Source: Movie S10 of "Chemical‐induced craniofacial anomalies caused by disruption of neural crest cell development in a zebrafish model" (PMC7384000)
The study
The authors expose zebrafish embryos to 12 chemicals known to be teratogens in mammals and examine the head skeleton, eyes, otic vesicles, heart and gene expression.

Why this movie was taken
It is one of 14 heart movies, covering untreated, DMSO (vehicle) and each chemical. This one shows a wild-type (RIKEN WT) embryo treated with dexamethasone (DEX), a corticosteroid, at 200 µM. Embryos were dechorionated and exposed in E3 medium from 4 hours post fertilization (hpf), with the solution replaced daily. Heart movies were taken at 72 hpf under a stereomicroscope in bright field; the caption for the control movie says samples were embedded in 3% methylcellulose. It is a single view with no fluorescent marker, so colours are not reporters. The zebrafish heart has one atrium and one ventricle; their size at maximum diastole was measured from the movies, and beats were counted over 10 s. There is no printed clock, scale bar or label, and the frame interval is not stated.

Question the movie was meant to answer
What are the form, size and beating of the heart in an embryo exposed to dexamethasone?

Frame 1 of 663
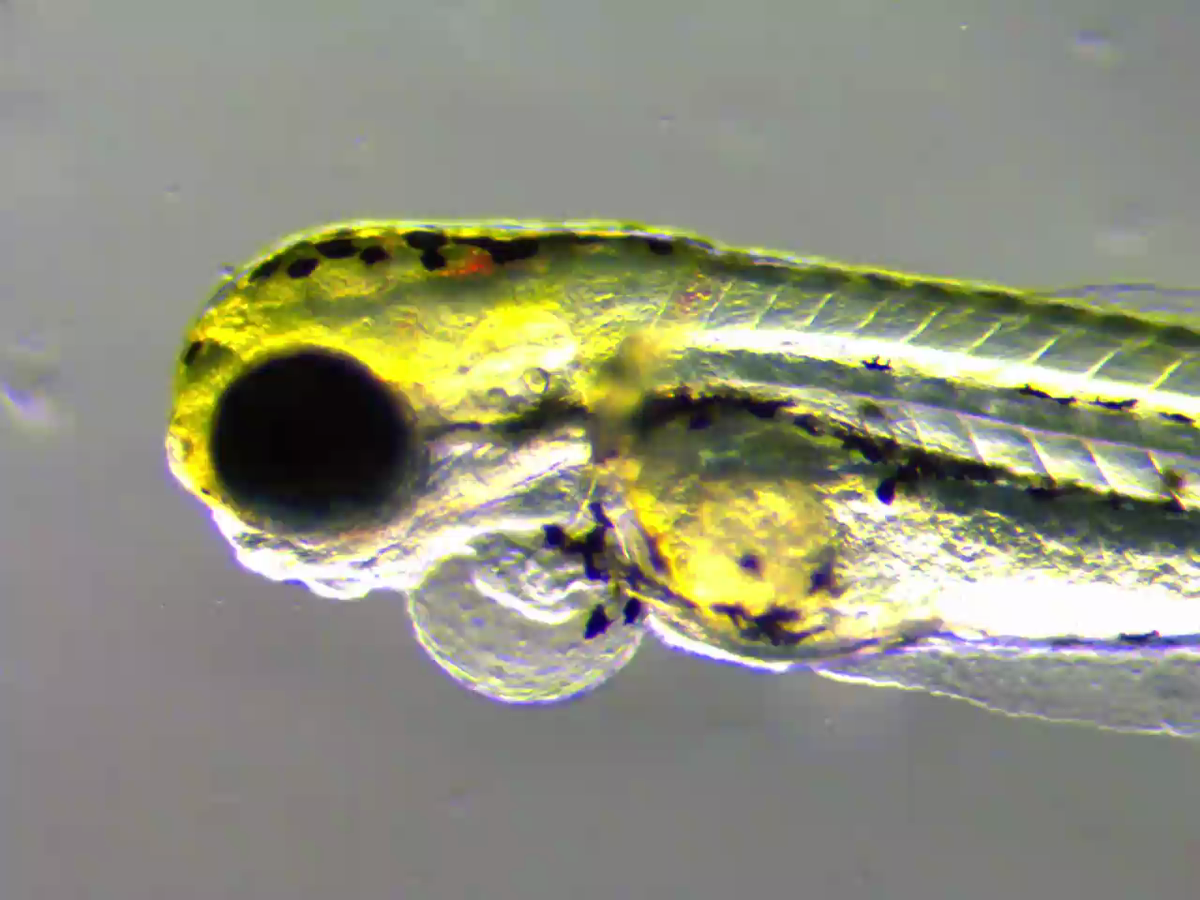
The heart of this larva is a two-chambered pump hanging in the pericardial cavity, between the throat and the yolk. Normally at this age, blood returning over the yolk enters the thin-walled atrium, passes the atrioventricular canal into the thicker ventricle, and leaves through the outflow tract to the gill arches. Pacemaker cells at the venous inflow start each beat, and a delay at the canal makes the atrium contract before the ventricle. Dexamethasone activates the glucocorticoid receptor, a transcription factor, so exposure from 4 hpf could alter heart formation, vessel permeability or fluid balance; the movie tests the outcome in chamber form, size and beating.

Already the pericardium is swollen with clear fluid: its thin wall balloons below the body, and the heart fills only the dorsal part of the sac, its curved wall standing out by refraction. This is pericardial oedema, which can result from weak pumping, leaky vessels or poor osmotic control, so it doesn't by itself prove a primary heart defect. The heart looks small and compact, but the boundary between atrium and ventricle is unclear and one frame cannot fix the cardiac phase. Trunk muscle segments and pigmented eye look well formed, so the embryo isn't grossly arrested, though the lower jaw seems short.

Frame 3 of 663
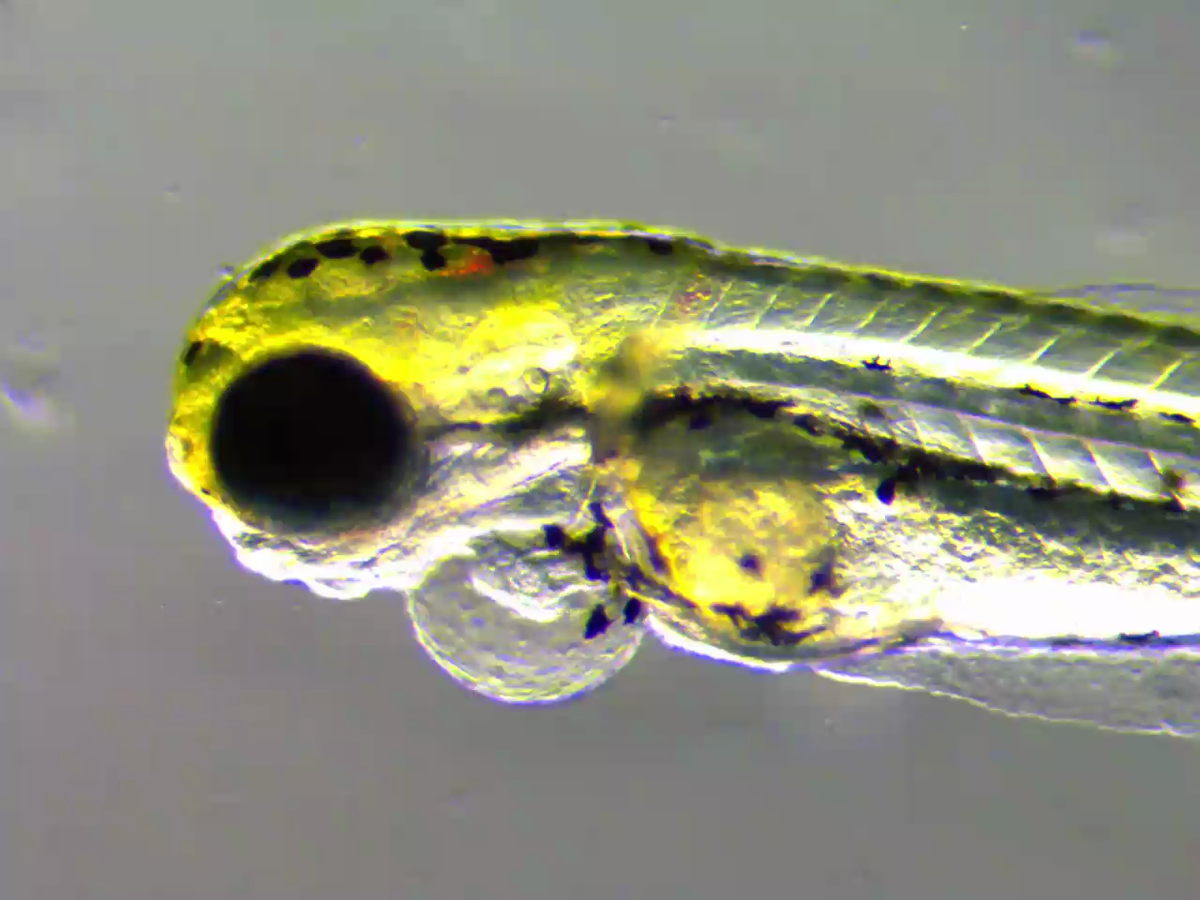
The heart is beating: within two frames its wall changes shape while the pericardial sac, the pigment cells beside the heart and the yolk stay put, so the cardiac muscle itself is moving rather than the larva drifting. The curved ventral wall, most likely the ventricle's, draws slightly inward and straightens, mainly at its rear end. The tissue inside it shifts too, and a smoother, paler area opens dorsally, near the pigment cells. This fits early ventricular contraction while the atrium begins to refill, but the chamber border is still indistinct, so the phase is a guess.

In heart muscle generally, an action potential lets calcium into the cells, and the sarcomeres then shorten. Excitation and contraction therefore still work to some degree in this dexamethasone-treated larva despite the oedema. The excursion is small, but these frames may not span a full stroke, so they cannot show weak pumping or give a rate.

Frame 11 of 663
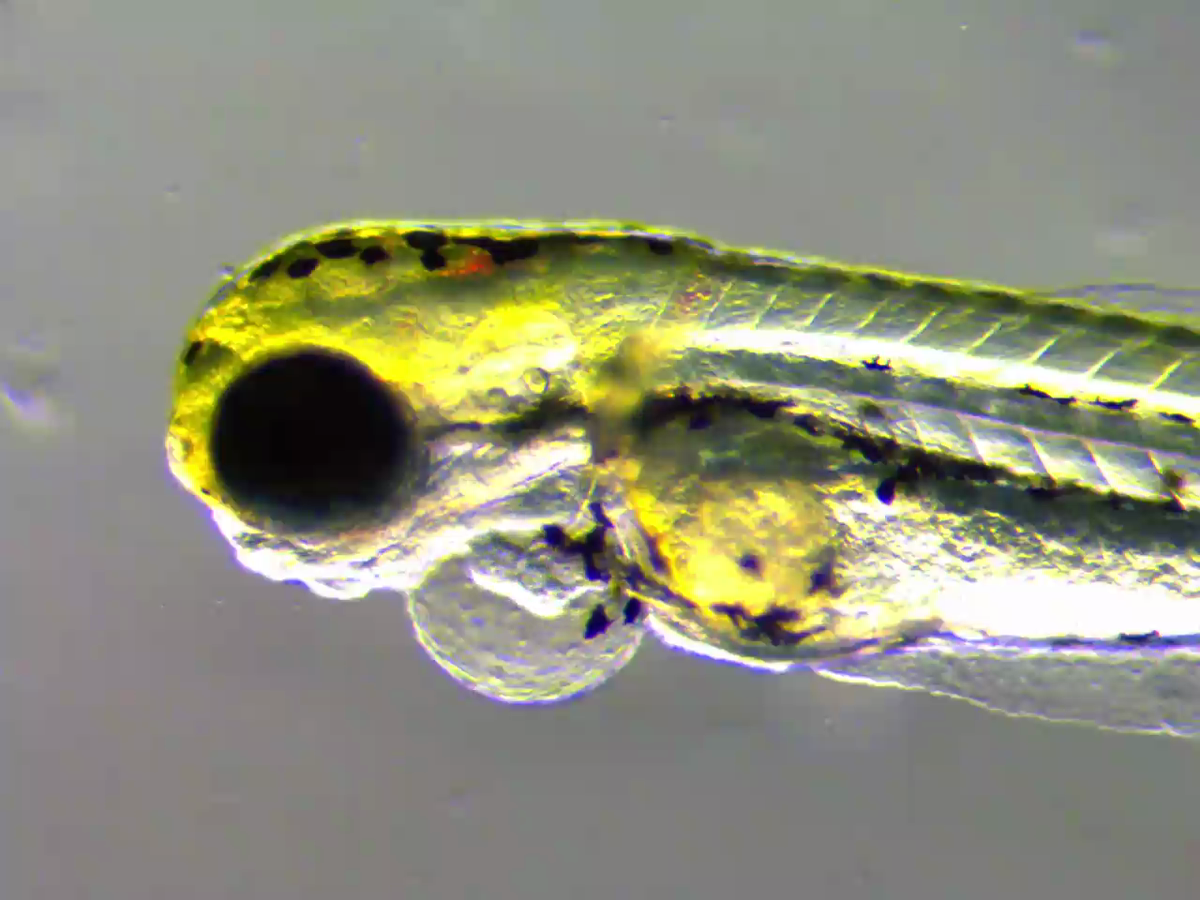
The heart has moved to another part of its cycle, and the tissue inside it has rearranged more than its outline. The smooth pale area beside the pigment cells has closed, and darker, granular tissue now reaches up to them. The ventral wall has thickened and bent into a blunt angle, while its front end stays almost fixed and its lowest point barely moves.

If the pale area was the refilling atrium, its loss could mean the atrium has emptied toward the ventricle. Yet the ventral wall does not bulge outward as a filling ventricle's should, so my earlier phase assignment is weaker. The wall may instead be folding or twisting as muscle shortens, and the granules could be blood cells or folded myocardium.

The heart looks the same from frame 3 to about frame 7, probably because one image is repeated, and then changes in two steps by frame 11. With so few distinct images the speed of the movement can't be judged. The pericardial sac stays equally distended, as expected for standing fluid that single beats don't displace.

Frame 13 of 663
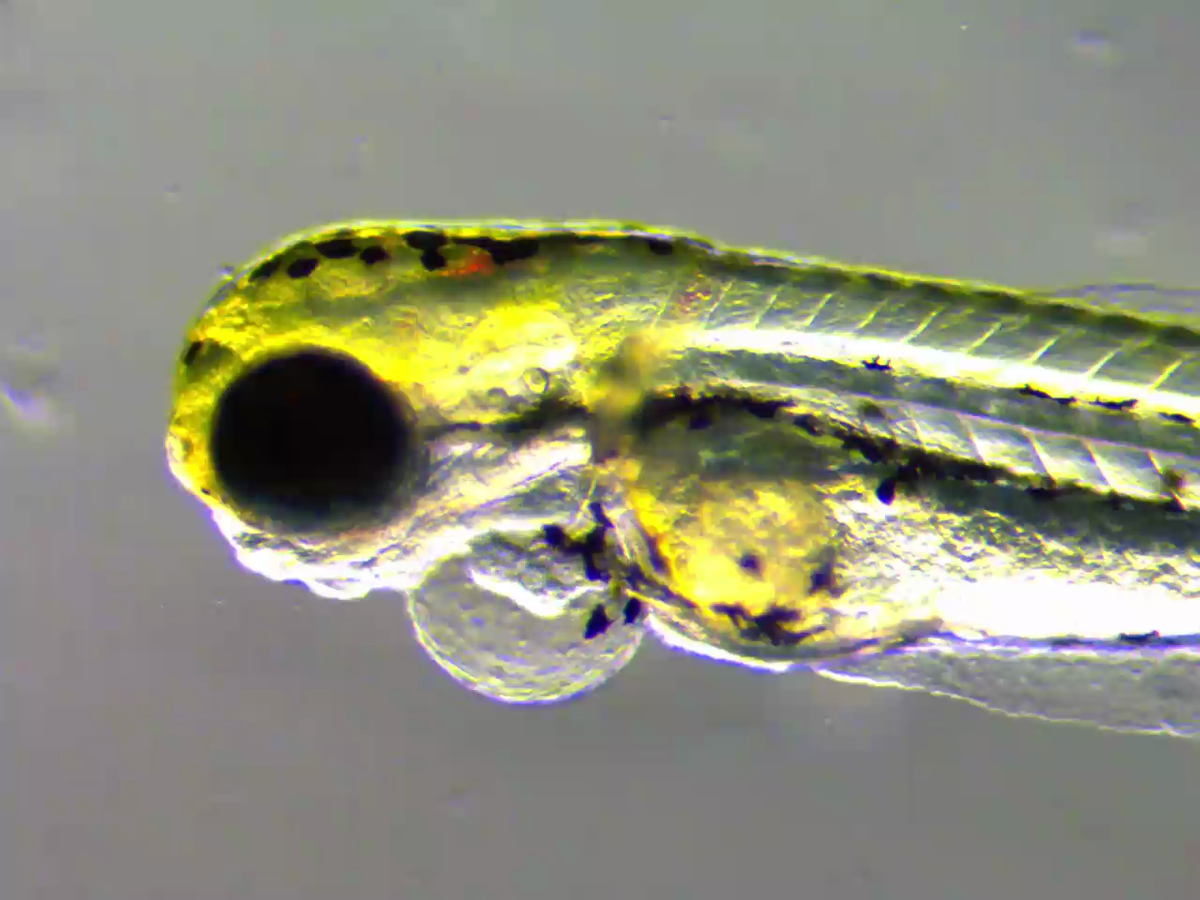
The heart shows no new movement over this interval, but this reports the recording rather than a resting heart. The ventral wall keeps its blunt angle and thickness and the granular tissue still reaches the pigment cells. The surrounding medium also stays unchanged down to its finest grain, as when one image is repeated.

The last real image therefore remains that of frame 11, with the ventral wall bent and thickened and no pale area beside the pigment cells. The heart may be held shortened near the end of contraction or be waiting for the next pacemaker signal; a repeated image cannot separate these. Neither chamber can be said to fill or empty, and no pause or slowed rhythm should be read from it. The pericardial sac stays equally swollen.

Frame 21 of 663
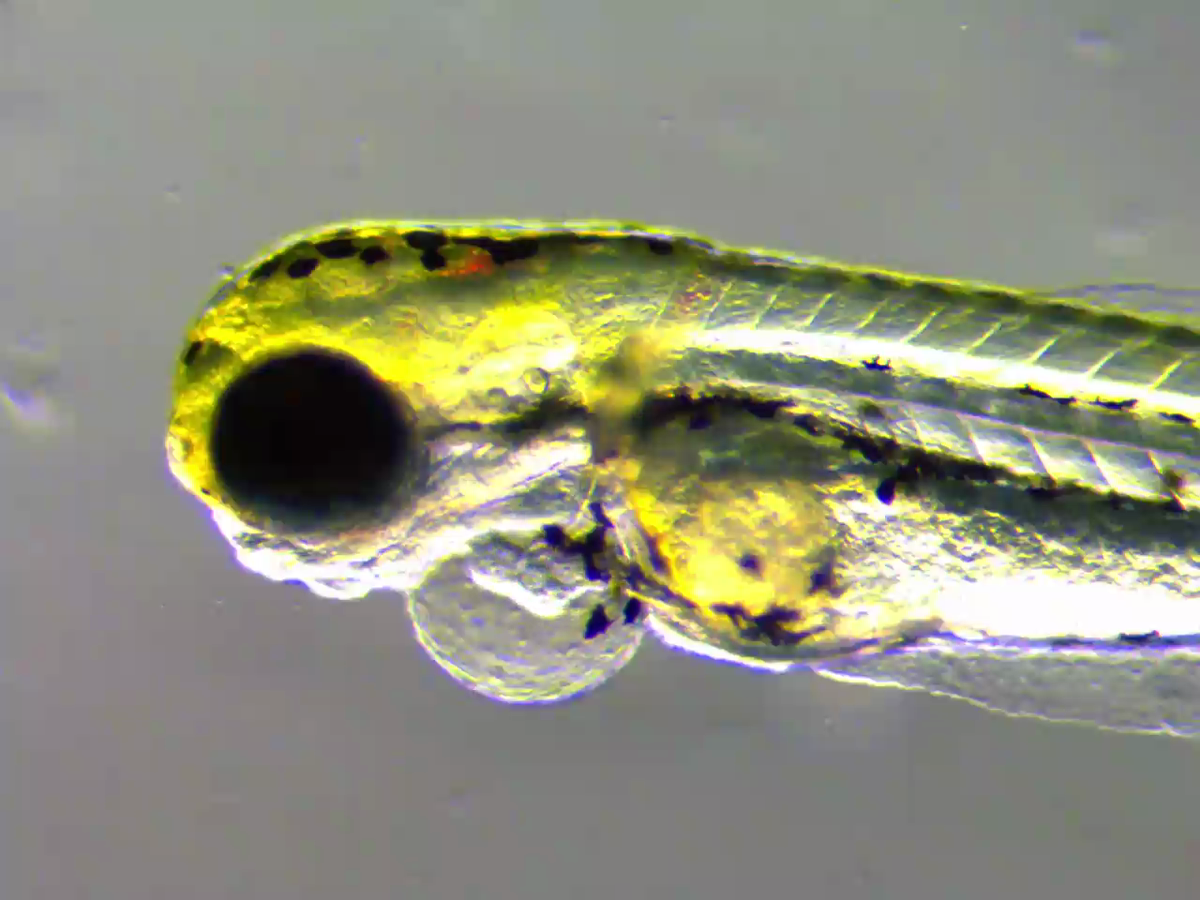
The heart does not visibly change over these eight frames, and again the image is repeated rather than the heart still. The ventral wall, the granules inside the heart, the pigment cells and even the grain of the surrounding medium all stay in place together. Living tissue and camera noise would not both freeze.

The recordings of untreated and vehicle-treated larvae from the same study stall over these same frames, so this stillness belongs to the filming and not to dexamethasone. It says nothing about heart rate, a skipped beat or the length of the rest between beats. It also can't show whether the granules are blood cells or folded heart wall, because both would look equally still.

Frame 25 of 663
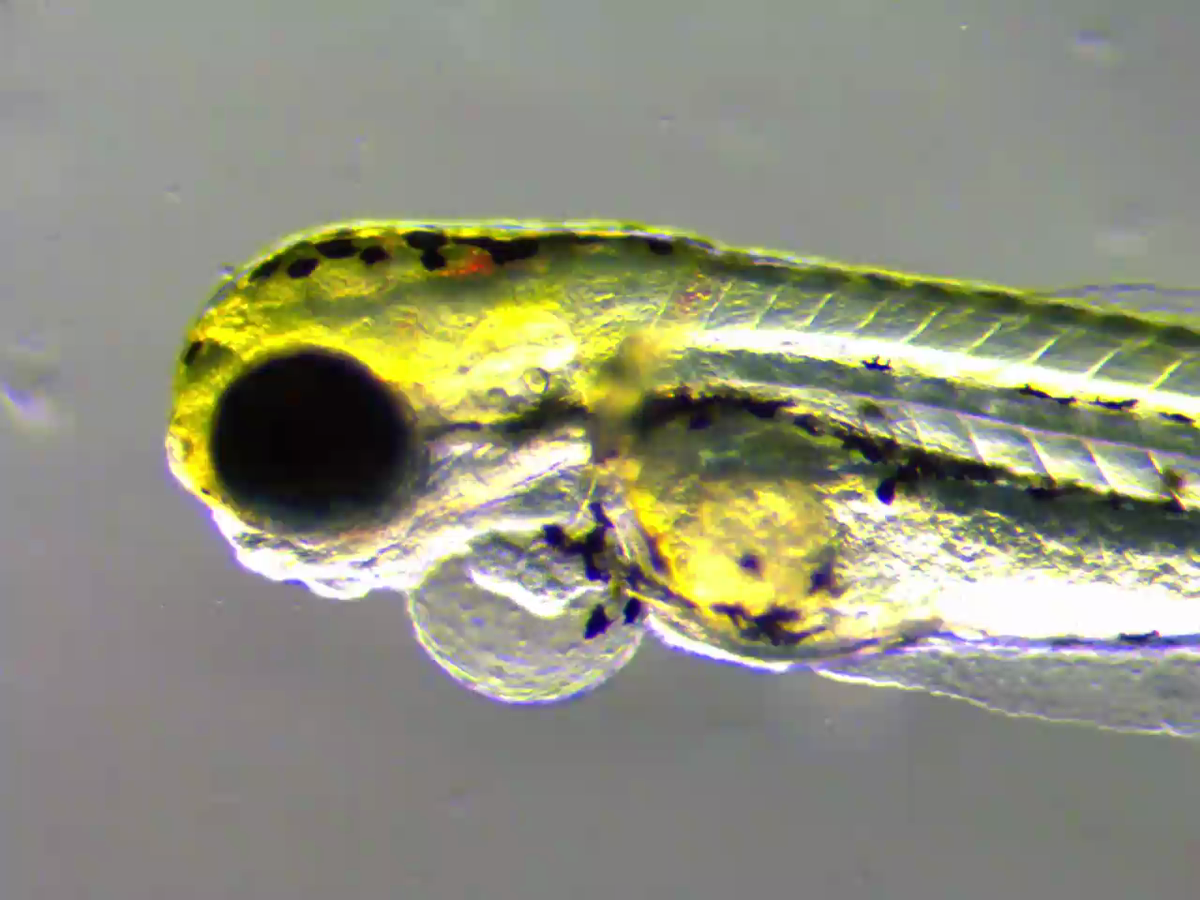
The heart again shows no visible change over these four frames: the bent ventral wall, the granular tissue above it and the distended pericardium all keep their form and place, so no new contraction or refilling can be reported. The repeated image has now lasted since about frame 11.

Because control larvae's recordings stall over the same frames, the pacemaker of this dexamethasone-treated larva can't be the cause. The heart has probably gone on beating without being recorded, or the video has been padded while little real time passed. Either way the time between frames 11 and 25 can't be used to judge its rhythm, and the next distinct image may come from any later beat.

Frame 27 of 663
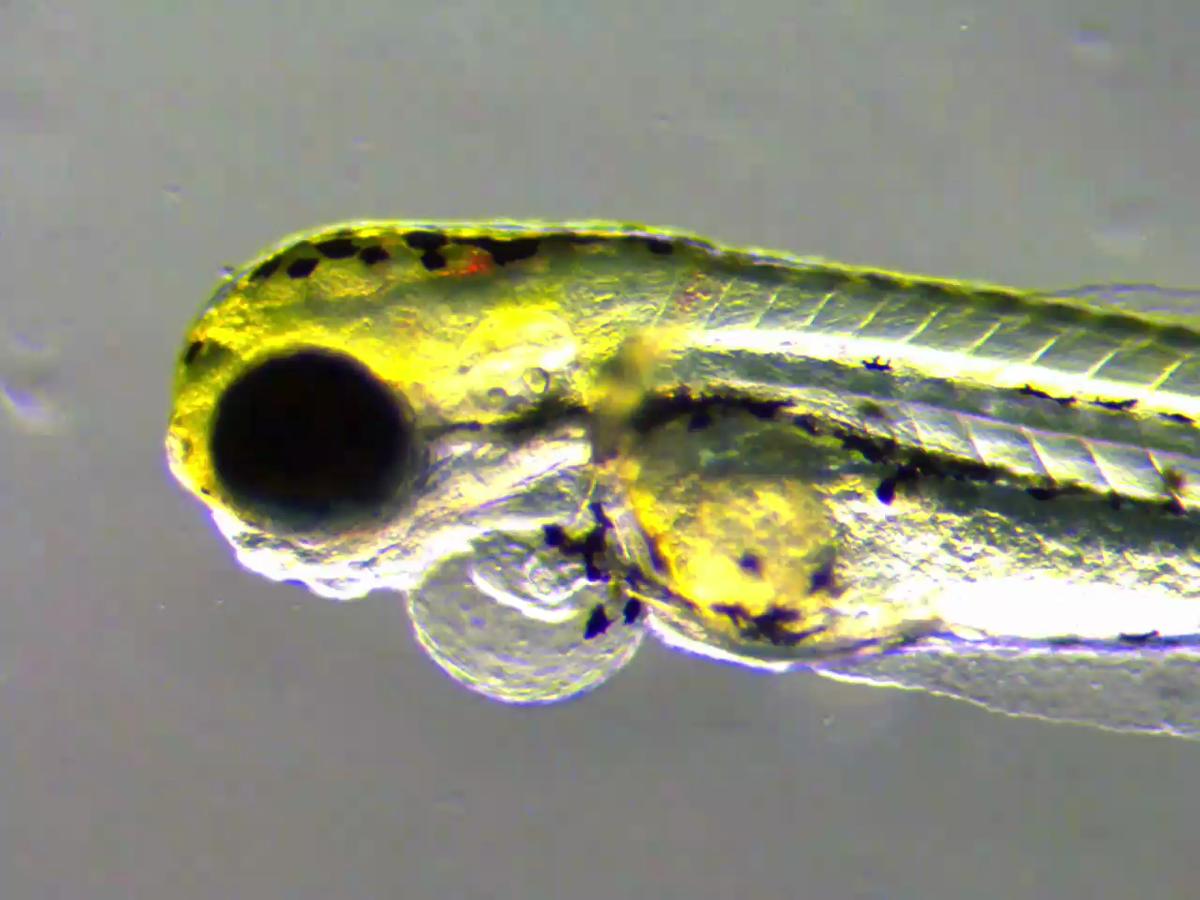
The heart is caught in another phase as distinct images resume, and its two chambers have probably changed in opposite directions. The ventral wall, bent into a blunt angle in the last image, is now a smooth outward curve reaching further back, as expected of a ventricle being filled. Behind and above it, a second bright contour has separated and drawn up toward the pigment cells, enclosing a small, rounded, granular body near the yolk side. As blood enters at that end, this is probably the atrium contracted, having pushed its contents into the ventricle.

The angle I read as one wall folding may therefore have been where two chamber edges overlapped. The inner contour could instead be the ventricle's own inner surface; a later ventricular contraction would help decide. The unchanged eye, pigment cells and pericardial sac show that the larva hasn't shifted. Because the real time between these two images is unknown, the speed of the change can't be judged here. The heart is still beating despite the oedema.

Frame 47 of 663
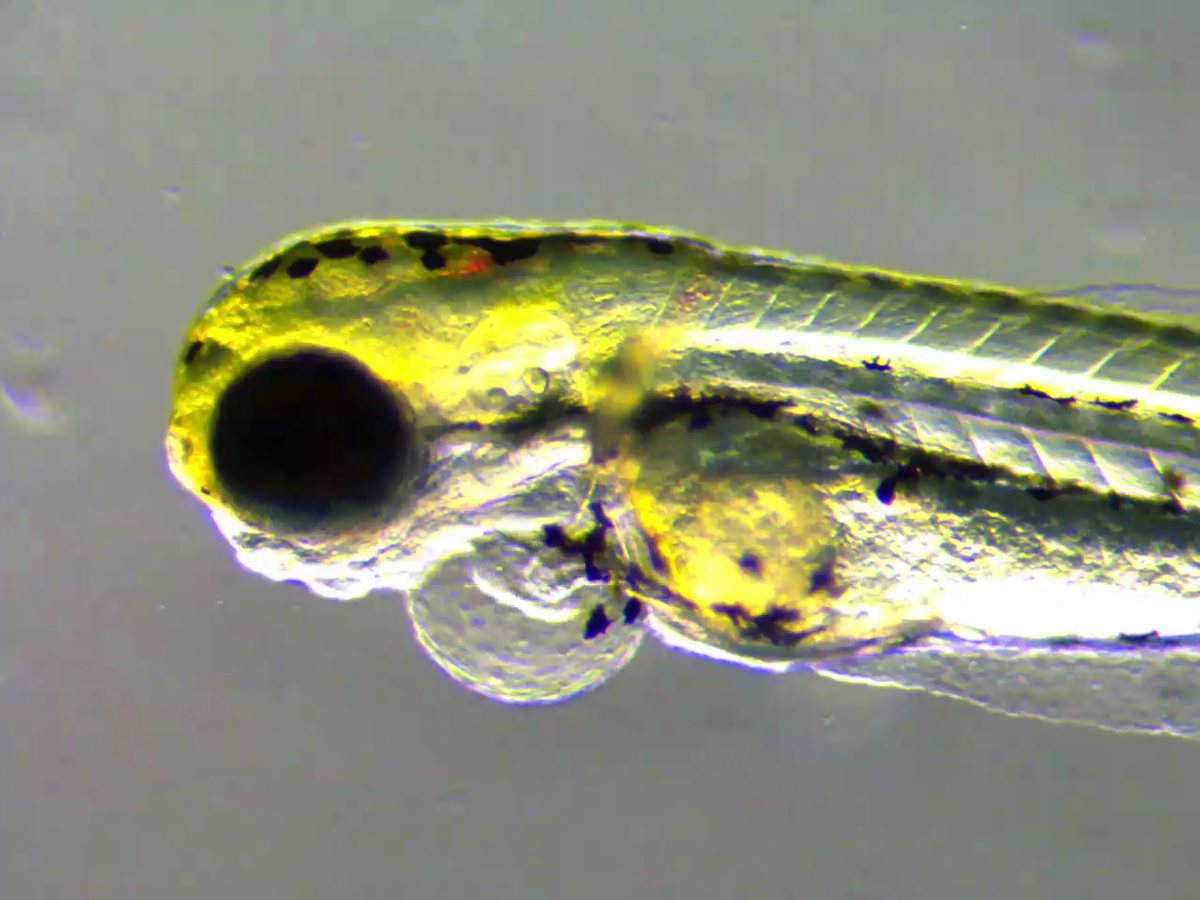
The heart has gone through a contracted, bent form and returned nearly to its earlier filled one, so this interval holds one full beat. After the filling at frame 27, the rear of the ventral wall pulled up and the wall became short, thick and angular by about frame 37, while the inner contour merged with it. This is probably the ventricle contracting, as the atrium behind it relaxes and refills. The smooth ventral curve and separate inner contour then reappeared abruptly at frame 47, probably as the atrium emptied into the ventricle again.

That return supports overlapping chamber edges rather than a permanently kinked wall, though the chamber border remains uncertain. The ventricle spent about half of these 20 frames nearer its rounded form and half nearer its bent one, so it draws up gradually and rounds out quickly. The bent image held before frame 27 matches the end of this contracted phase. The beat recurs in this oedematous heart, but its rate needs the frame interval, and a small change in outline alone doesn't measure output.

